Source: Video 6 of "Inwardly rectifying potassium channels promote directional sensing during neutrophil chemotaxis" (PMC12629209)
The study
The authors ask how membrane potential and potassium channels affect neutrophil migration, using drugs, mutants, voltage imaging and optogenetics in living zebrafish larvae and in cultured cells.

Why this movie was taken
It tests the optogenetic tool. Neutrophils migrating spontaneously in the caudal hematopoietic tissue of a zebrafish larva express CoChR, a light-gated channel that admits cations, and ASAP3, a membrane voltage sensor that dims when the membrane depolarizes. Left panel: red channel, labelled mCherry-CAAX in the frames (the paper calls the construct CoChR-mCherry or CoChR-mCherry-CAAX), marking the cell. Right panel: ASAP3. Both are shown in grey. A box marks the frame and region of stimulation; the methods describe a 445 nm laser with a 3 s exposure. Printed clock 0 to 100 s, 11 frames, about 10 s apart. Scale bar 10 µm.

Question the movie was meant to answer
Does light stimulation of part of the cell change the ASAP3 signal, where and for how long, and what does the cell do before and after?

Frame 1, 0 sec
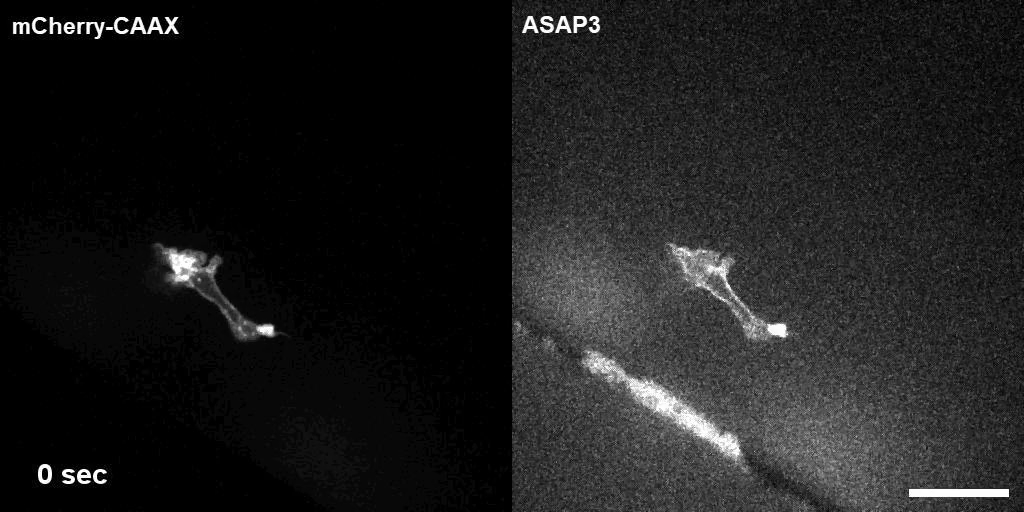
A single neutrophil is polarized for crawling through the caudal hematopoietic tissue, about 15 µm long, with a broad, ruffled end, a narrow body and a compact bright knob trailing a thin fibre. In migrating neutrophils generally, Rac-driven actin assembly pushes the front while RhoA and myosin contract the rear, so the broad end is probably the leading edge and the knob the uropod; later displacement must confirm this. A faint, blurred mCherry haze extends beyond the flank of the ruffles, so the front probably has a second lobe lying above or below the focal plane, already present before stimulation.

Ion gradients and potassium conductance normally help keep the inside of the membrane negative. Light opening CoChR should let cations in and depolarize it, dimming ASAP3. The test is whether that change stays local or spreads through this small cell, and whether protrusion follows.

No stimulation box is present, so this is a baseline, although the light exciting ASAP3 could itself open some CoChR. ASAP3 outlines the membrane and is brightest at the knob, where the display is saturated. The ruffled end is strong in mCherry but comparatively modest in ASAP3, which could mean a more depolarized front or simply different distribution of the two proteins. The long bright body nearby lacks matching mCherry signal, so it is probably autofluorescent tissue rather than another labelled neutrophil.

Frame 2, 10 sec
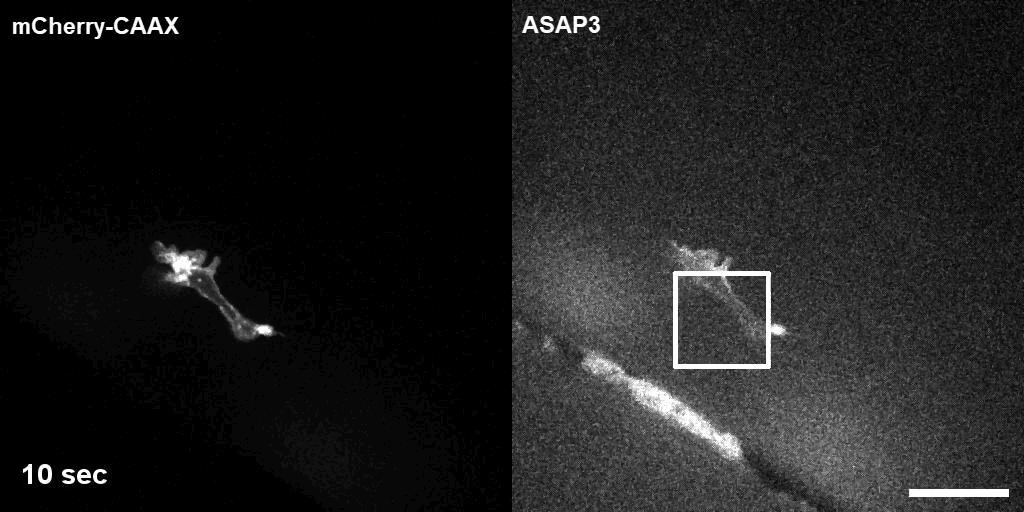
The neutrophil has probably depolarized as blue light opened CoChR and let cations in. Inside the stimulation box, which covers the body and the base of the front, ASAP3 over the body loses roughly half or more of its signal and the crisp membrane outline nearly disappears. mCherry still shows the same body in place, and the neighbouring bright tissue keeps its signal, so loss of membrane, a focus shift or general dimming is unlikely.

The drop is not confined to the box: the ruffles outside it and the uropod knob just beyond its edge each lose about a fifth. The knob only looks unchanged because it is saturated; its saturated area has shrunk. Current normally spreads through a cell this small within milliseconds, so a whole-cell fall like this is what depolarization predicts. The much deeper loss that stops within a micrometre or two of the box edge is harder to explain by voltage and suggests that the 445 nm laser also bleached or photoswitched ASAP3. Related ASAP sensors do photoswitch reversibly under blue light, strongly at 470 nm but much less at 440 nm (PMC5987426).

The ruffles rearrange slightly, but the cell and its blurred second lobe have barely moved, so no protrusion or polarity change yet follows the stimulus.

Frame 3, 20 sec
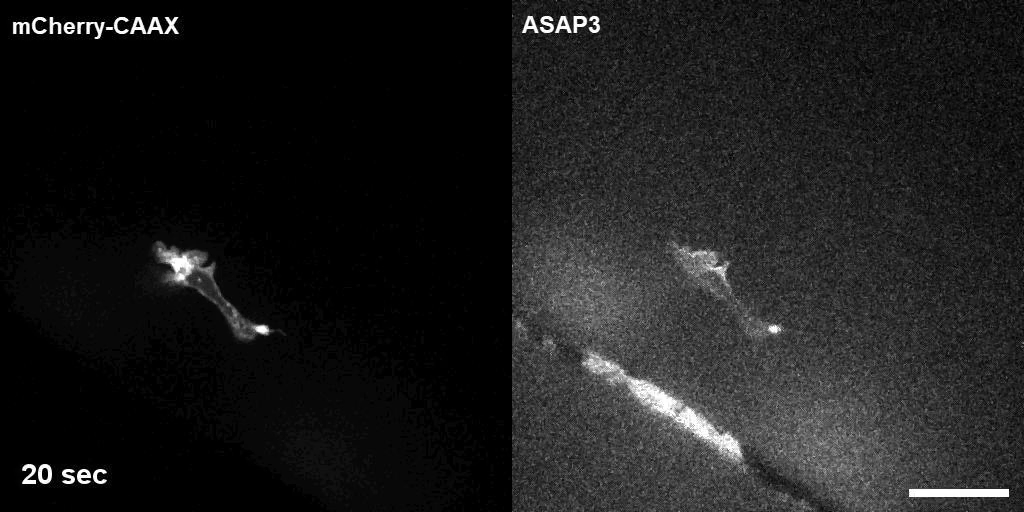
The neutrophil has not regained its ASAP3 signal, although the stimulation box is gone, and the loss has deepened outside the stimulated region. The body stays at a little under half its starting ASAP3 relative to mCherry, while the uropod knob, which had lost about a fifth, is now down by about two fifths and the front ruffles by nearly a third. mCherry still outlines the whole cell, so the membrane is in place.

CoChR normally closes within tens of milliseconds in the dark (12–20 ms in zebrafish neurons, PMC7170653), and a small cell should then repolarize quickly through its potassium conductance. A loss lasting this long could mean depolarization maintained by the ASAP3 excitation light, which also activates CoChR, or slow recovery from the cation load; either would dim the whole cell. The body remains dimmest, however, and voltage should even out along the cell. ASAP3 switched off or bleached in the body and now exchanging with sensor from the two ends would dim the ends too, so both processes may contribute.

The side projection near the shoulder shortens and thickens, while the knob draws toward the body by about a third of a micrometre. The blurred lobe at the front edges forward by a similar amount, and net migration is small.

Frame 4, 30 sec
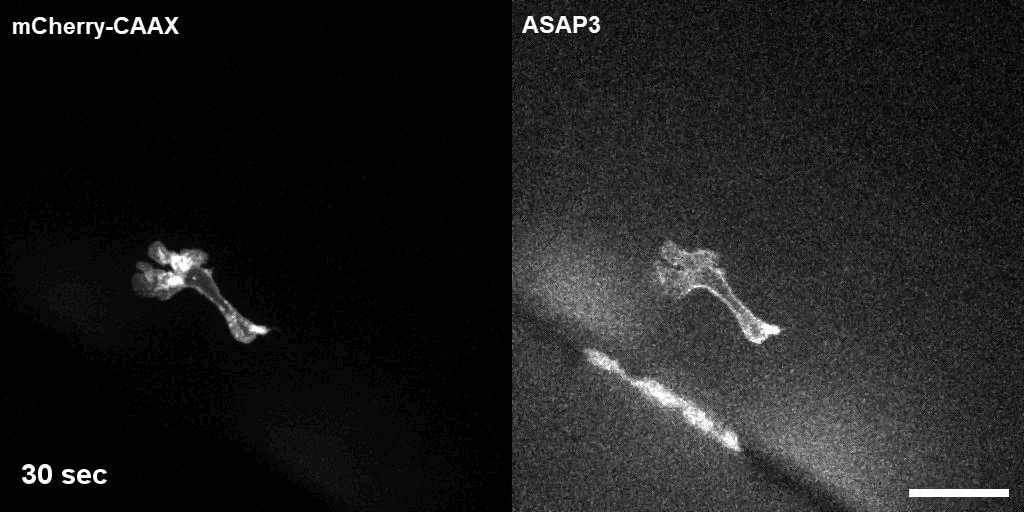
The neutrophil has probably repolarized along its body and rear: ASAP3 returns within 10 s, restoring a sharp membrane outline on both sides and around the bulbous rear. The plane of focus has moved at the same time, since mCherry in the body also brightens by nearly half and the neighbouring tissue changes profile, so absolute brightness exaggerates the recovery. Relative to mCherry, ASAP3 is still back near its starting level in the uropod and rear body and to roughly four fifths in the middle. With CoChR closed, potassium efflux and ion pumping could restore the negative interior. Permanent bleaching alone is now less likely; reversible photoswitching remains possible.

The front does not recover with the body. Its ASAP3 stays at about 70% of the starting level relative to mCherry, as at 20 s. A whole-cell repolarization should brighten both ends, so the front may remain depolarized, may have lost working sensor, or may differ because another slice of it is being seen.

A broad second lobe now stands sharp beside the first, separated by a cleft. It occupies the place of the blurred lobe seen since before stimulation, so most of its appearance is focus; real growth in these 10 s is at most about 1 µm. The first lobe's tip hardly moves and the uropod draws in by about half a micrometre. The stimulus therefore did not create this protrusion, whose base lies at the edge of the boxed region.

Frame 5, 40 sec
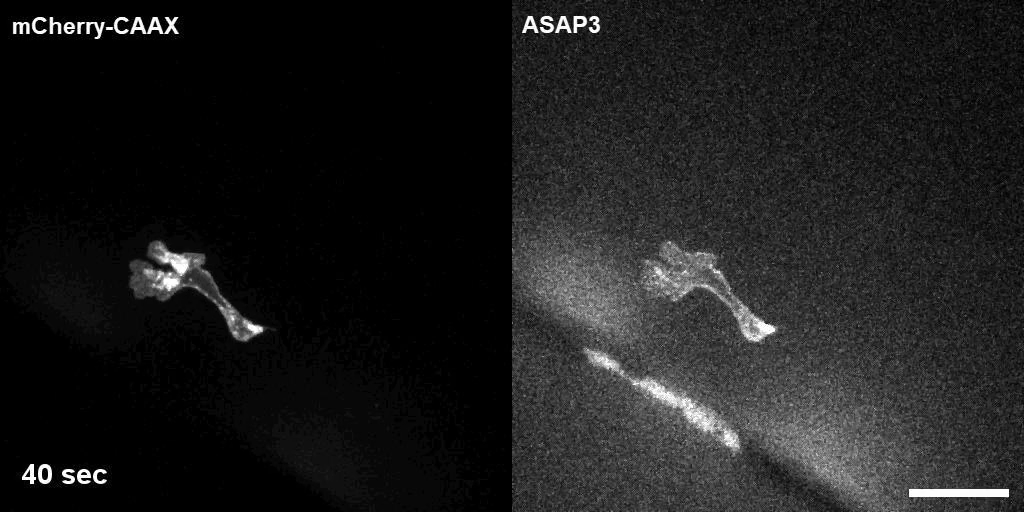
The neutrophil appears to hold its recovered membrane potential in the body and rear: ASAP3 relative to mCherry is almost unchanged there in a second consecutive frame. The focal plane has also stayed at its new level, so persistence by itself would not exclude a focus effect; the comparison with mCherry is the better evidence. The front still has not regained its starting ratio. Because imaging has continued without another comparable loss, my earlier idea that ASAP3 excitation alone kept CoChR open at 20 s now looks less likely. Slow restoration of ion balance or reversible sensor photoswitching both remain possible.

Both front lobes advance by a little under half a micrometre, with the cleft between them still open, while the small ruffles at the shoulder draw in. The uropod knob moves forward by a similar amount, which would fit actin pushing the lobes and myosin contracting the rear, though every step is small. ASAP3 brightens in patches of the broad lobe where mCherry is also strong, so folded membrane explains this better than local hyperpolarization.

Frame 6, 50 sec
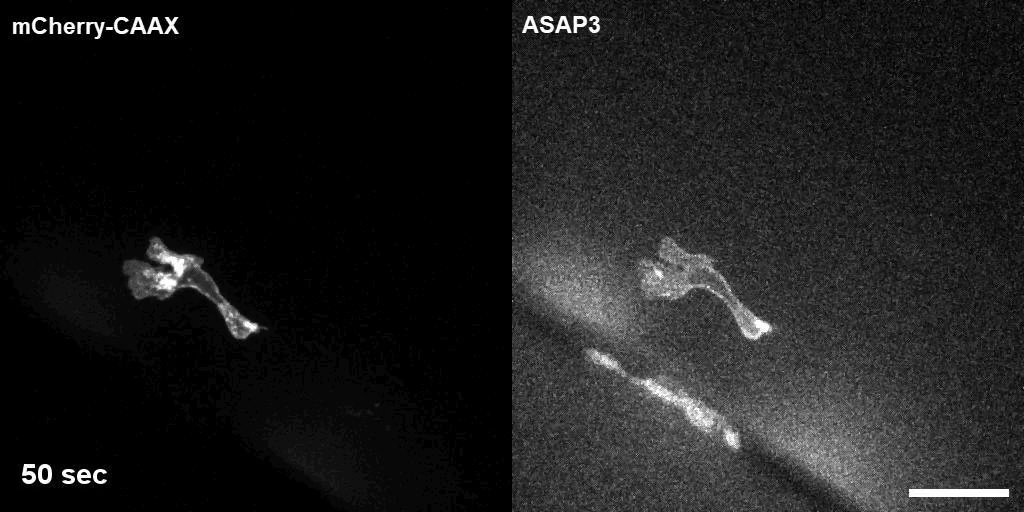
The neutrophil is crawling slowly, with its voltage signal still recovered in the body and rear. Both front lobes extend by roughly half a micrometre while the knob draws in by a similar amount, so front and rear again move together. That strengthens the reading of the knob as the uropod, with actin probably driving the lobes and myosin pulling up the rear, although the steps are small.

The two lobes persist with a cleft between them. The cell is probably still sampling two directions, as neutrophils often do when no strong gradient selects one.

ASAP3 outlines the formerly stimulated body and forms a continuous rim around the rear, so no depolarization is returning there. The front stays dimmer than that rim despite strong mCherry. Its one bright ASAP3 patch lies in the folded lobe, so extra membrane remains the likelier cause than local hyperpolarization.

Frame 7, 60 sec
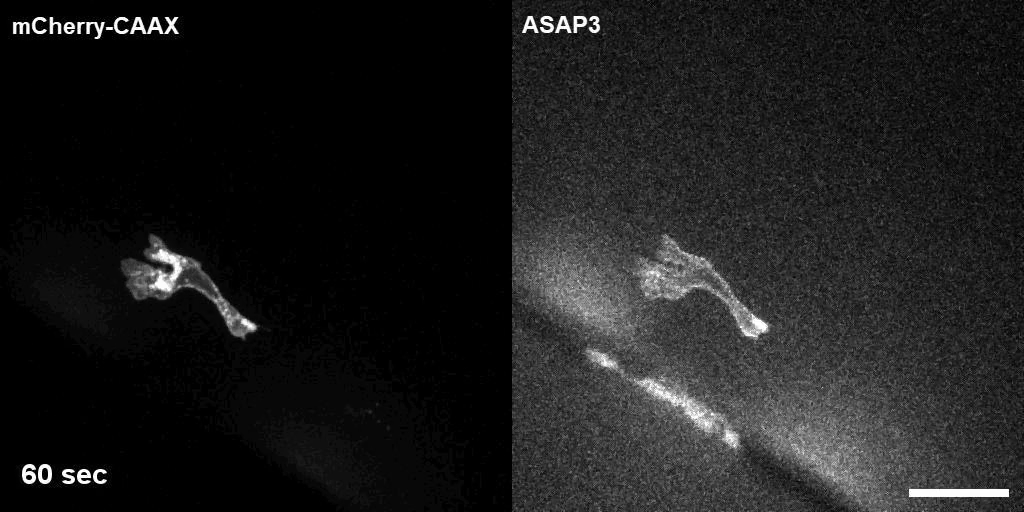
The neutrophil keeps its recovered voltage signal and is rearranging its front more than travelling. ASAP3 still outlines both sides of the formerly stimulated body and the rear, so about 30 s after the signal returned there is no second depolarization.

The two lobes now behave differently: one narrows to a point and gains about half a micrometre, while its broader neighbour hardly advances. The small projection on the shoulder flattens into the body. Actin assembly is probably shifting between competing protrusions, with neither yet dominant. The uropod's bulb narrows slightly but its tip stays almost in place, so the rear has paused rather than kept pace with the front.

mCherry now forms a continuous bright band around the base of the cleft, probably where membrane folds or overlaps. ASAP3 has no matching band, and its bright patch in the broad lobe has faded. Unfolding of that lobe would explain this, but so would a local voltage change or different distributions of the two proteins, so my membrane-fold explanation remains unproven.

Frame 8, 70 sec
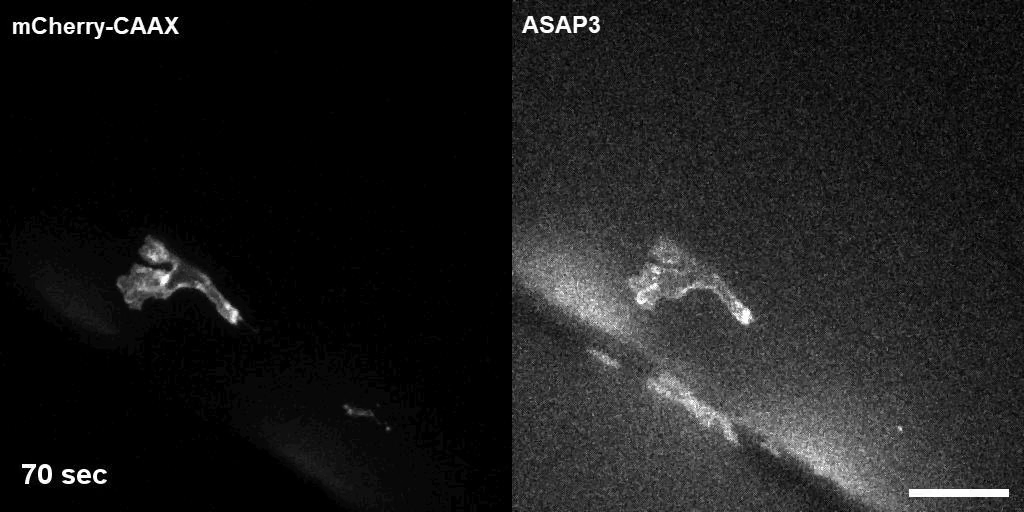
The neutrophil now pulls in its rear, ending the pause of the previous interval. The uropod moves almost 2 µm toward the body and its bulb becomes compact. This is the largest rear step so far and confirms the knob as the uropod. The trailing fibre is pulled along too, its end moving by about 1.2 µm as it lengthens from about 1.4 to 2 µm, so it lags the retracting rear without being fixed in place. Myosin contraction and release of rear adhesions would explain the step, though neither is labelled.

At the front, the broad lobe swings rather than simply spreads: its corner beside the cleft withdraws by nearly 1 µm while its far side pushes out by about as much, turning it away from its neighbour. The pointed neighbour becomes blunt without advancing. Both lobes persist.

ASAP3 still marks the uropod and the body's inner curve, so the cell shows no second whole-cell depolarization. The opposite edge fades in both channels and the neighbouring tissue changes profile, so a focus shift is likelier than local voltage loss and may account for part of the bulb's change in shape. New ASAP3 patches in the broad lobe only partly match mCherry, so folds alone may not explain them. With retraction coming about 40 s after recovery, a link to the stimulus remains unproven.

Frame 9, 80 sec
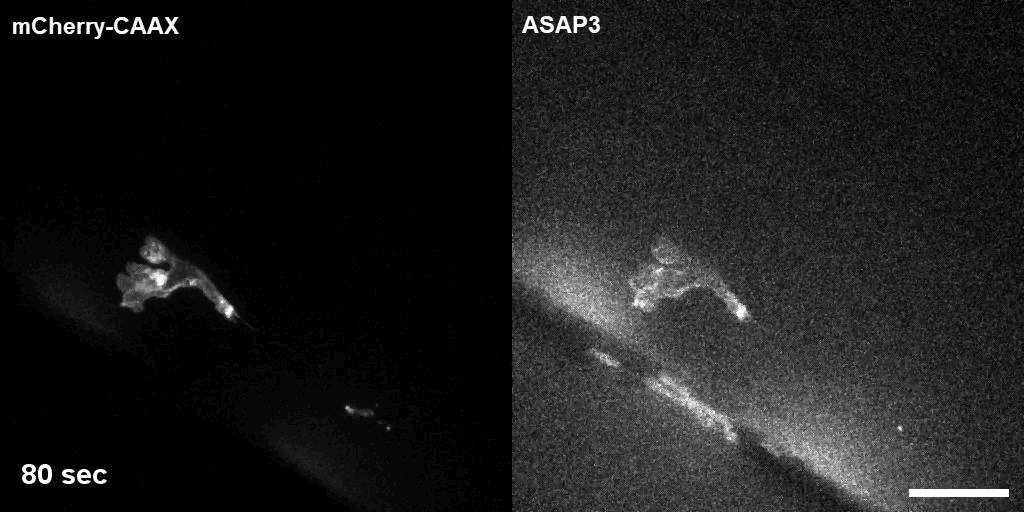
The neutrophil keeps drawing in its rear, but more slowly than before: the uropod advances about half a micrometre. The end of its trailing fibre also moves forward, by about a third of a micrometre, so the fibre is being dragged behind the cell with a slight lag. It is probably a thin membrane remnant of the retracting rear; any adhesion holding it is giving way.

The front does not convert this into clear advance. The broad lobe's leading edge stays nearly in place and the other lobe becomes rounder, with the cleft still separating them. Neither lobe gains a clear advantage, and the cell is shortening more than travelling.

ASAP3 still marks the uropod and front, so there is no second abrupt whole-cell depolarization about 50 s after recovery. The middle of the inner curve dims, but mCherry's edge also softens there, favouring focus or membrane shape over local voltage change. In the broad lobe, the curled ASAP3 patches gather into one compact patch, probably as membrane refolds.

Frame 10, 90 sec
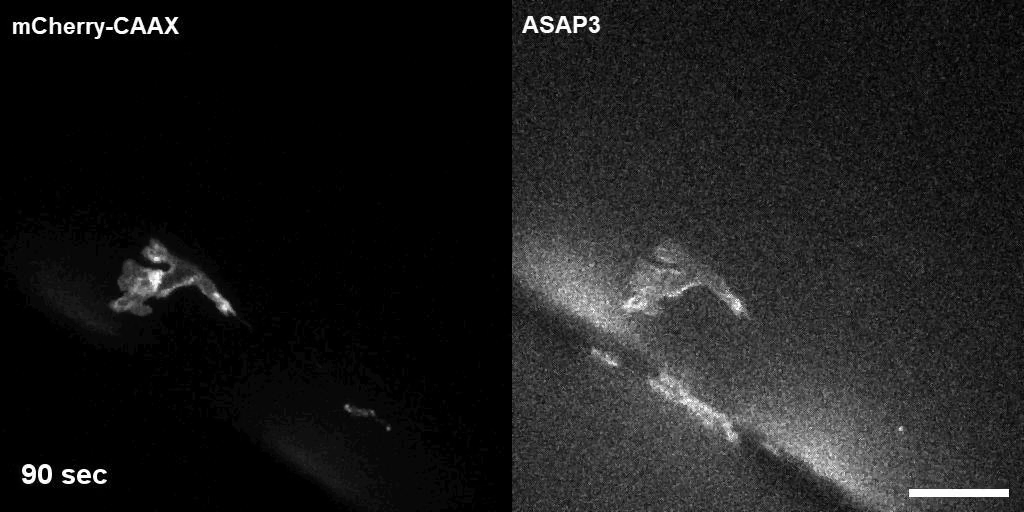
The neutrophil is settling its two-way choice at the front: the broad lobe pushes out about 1 µm at its tip, on the side away from the cleft, and starts a rounded bulge on its flank, while the other lobe shrinks back slightly and narrows. Actin assembly is probably concentrating in the broad lobe, though the losing lobe is still there. Because the advancing tip points well to one side of the body's axis, the cell is bending into a turn.

The rear follows only in part. The uropod's knob, its tapered tip and the end of the trailing fibre all shift forward by roughly a third to half a micrometre, so the rear moves as a unit rather than stretching from a fixed attachment.

ASAP3 sharpens again along the inner curve, supporting focus or membrane shape as the cause of its earlier dimming. The uropod and rear body are about 15% dimmer in ASAP3 relative to mCherry than 10 s before, and mCherry at the knob hardly falls, so rearranged membrane does not fully explain it. Sensor bleaching, focus or a slight depolarization could. The recovered signal persists about 60 s after its return, but weaker.

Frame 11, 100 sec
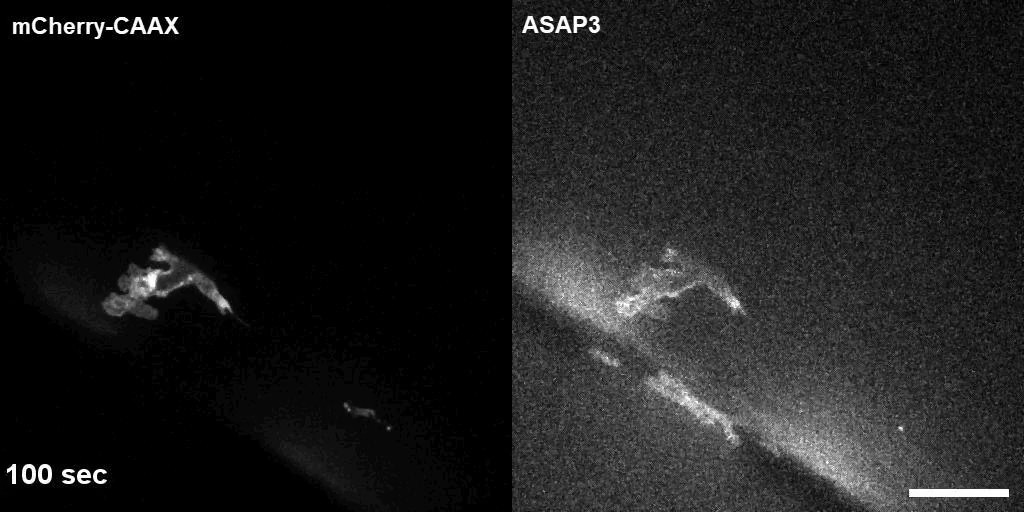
The neutrophil is committing further to one front: the broad lobe advances about 0.7 µm and the rounded bulge along its flank lengthens, while the competing lobe draws back about 1 µm and shrinks. Actin assembly and membrane are probably being redirected into the winning protrusion. The uropod follows by less than half a micrometre, and its fibre by about a quarter. Over the last 30 s the fibre's end has travelled about as far as the rear, so it is trailing rather than anchored.

ASAP3 still marks the inner curve and the front. The knob is compact again but its ASAP3 has not risen, so the weaker signal of 90 s persists. A slow fade, to roughly four fifths of the level at 30 s in the uropod and rear body relative to mCherry, fits gradual sensor bleaching as well as a slow voltage change.

Over the whole movie, ASAP3 fell abruptly once, most strongly in the stimulated body, and the body and rear were largely back by 30 s without a second abrupt loss; the front regained little. The cell kept its rear as a rear but turned: its winning lobe advanced at roughly 65° to the path of the uropod. Transient depolarization fits, but one cell without a CoChR-free control cannot exclude sensor photoswitching, and the winning lobe was already faintly present before stimulation.

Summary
A crawling neutrophil assembles actin at its front and contracts myosin at its rear, while potassium conductance and ion pumps normally keep its interior negative. Opening CoChR should let cations in and depolarize it, dimming ASAP3. At 0 s the cell was already polarized, with a second front lobe faintly visible out of focus. At 10 s, with the stimulation box over its body and the base of its front, ASAP3 fell by more than half relative to mCherry in the body and by about a fifth in the front and uropod outside the box. At 20 s the body was still dim and both ends had dimmed further. By 30 s the uropod and rear body were near their starting level and the middle at roughly four fifths, while the front had not recovered.

The second lobe became sharp at 30 s, mostly because the focal plane moved. The two lobes coexisted while the rear paused and then retracted, most strongly at 60–70 s. From 90 s the broad lobe advanced as its neighbour shrank, probably because actin assembly shifted between them. Winning lobe and uropod each moved roughly 5 µm over 100 s, but at about 65° to each other, so the cell turned. ASAP3 in the rear faded slowly after recovery.

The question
The movie answers partly. ASAP3 changed with stimulation: it fell throughout the cell, most inside the box, and the uropod dimmed too although display saturation hides much of this. The body was still dim at 20 s and largely recovered by 30 s, so its abrupt loss lasted more than 10 s but less than 30 s; the front stayed low relative to mCherry. The recovery coincides with a focus change, but mCherry rose far less than ASAP3 in the body, so it is not only focus. Before stimulation the cell was polarized, but one frame cannot show its speed. During the loss it barely moved; afterwards it advanced both lobes slowly, retracted its rear and turned. The winning lobe existed before stimulation, with its base at the edge of the box, so it was not induced from nothing; whether light favoured it is untested. Depolarization is likely, but sensor photoswitching is not excluded.

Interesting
The ASAP3 loss had a steep step at the box edge (10 s), then deepened outside it (20 s). Voltage should equalize quickly in so small a cell, so the step suggests that light also switched off or bleached ASAP3 locally, with sensor then mixing along the membrane. Earlier ASAP sensors photoswitch reversibly under 470 nm light but recover over about a minute and switch much less at 440 nm (PMC5987426), so this does not settle it. I am fairly confident of the step, less of its cause. Stimulating cells with ASAP3 but no CoChR, with faster imaging, would test it.

The front is dimmer in ASAP3 relative to mCherry than the rear at 0 s, and more so after stimulation because only the body and rear recovered. This could mean a depolarized front, but uneven protein distribution, lost sensor or a different focal slice are as plausible; confidence is low. A voltage-insensitive ASAP mutant and whole-cell stacks would separate them.

The cell had two front lobes, one of which later won and turned it. Competition for actin or membrane could settle direction; in neutrophils generally, membrane tension from one front restrains others (PMC4900667). The study's tail-stimulation movie shows a neutrophil branching and switching fronts before its stimulation box appears, so light is not needed for this. The shapes are clear, the mechanism a guess. Actin and myosin reporters in stimulated and unstimulated cells would test it.

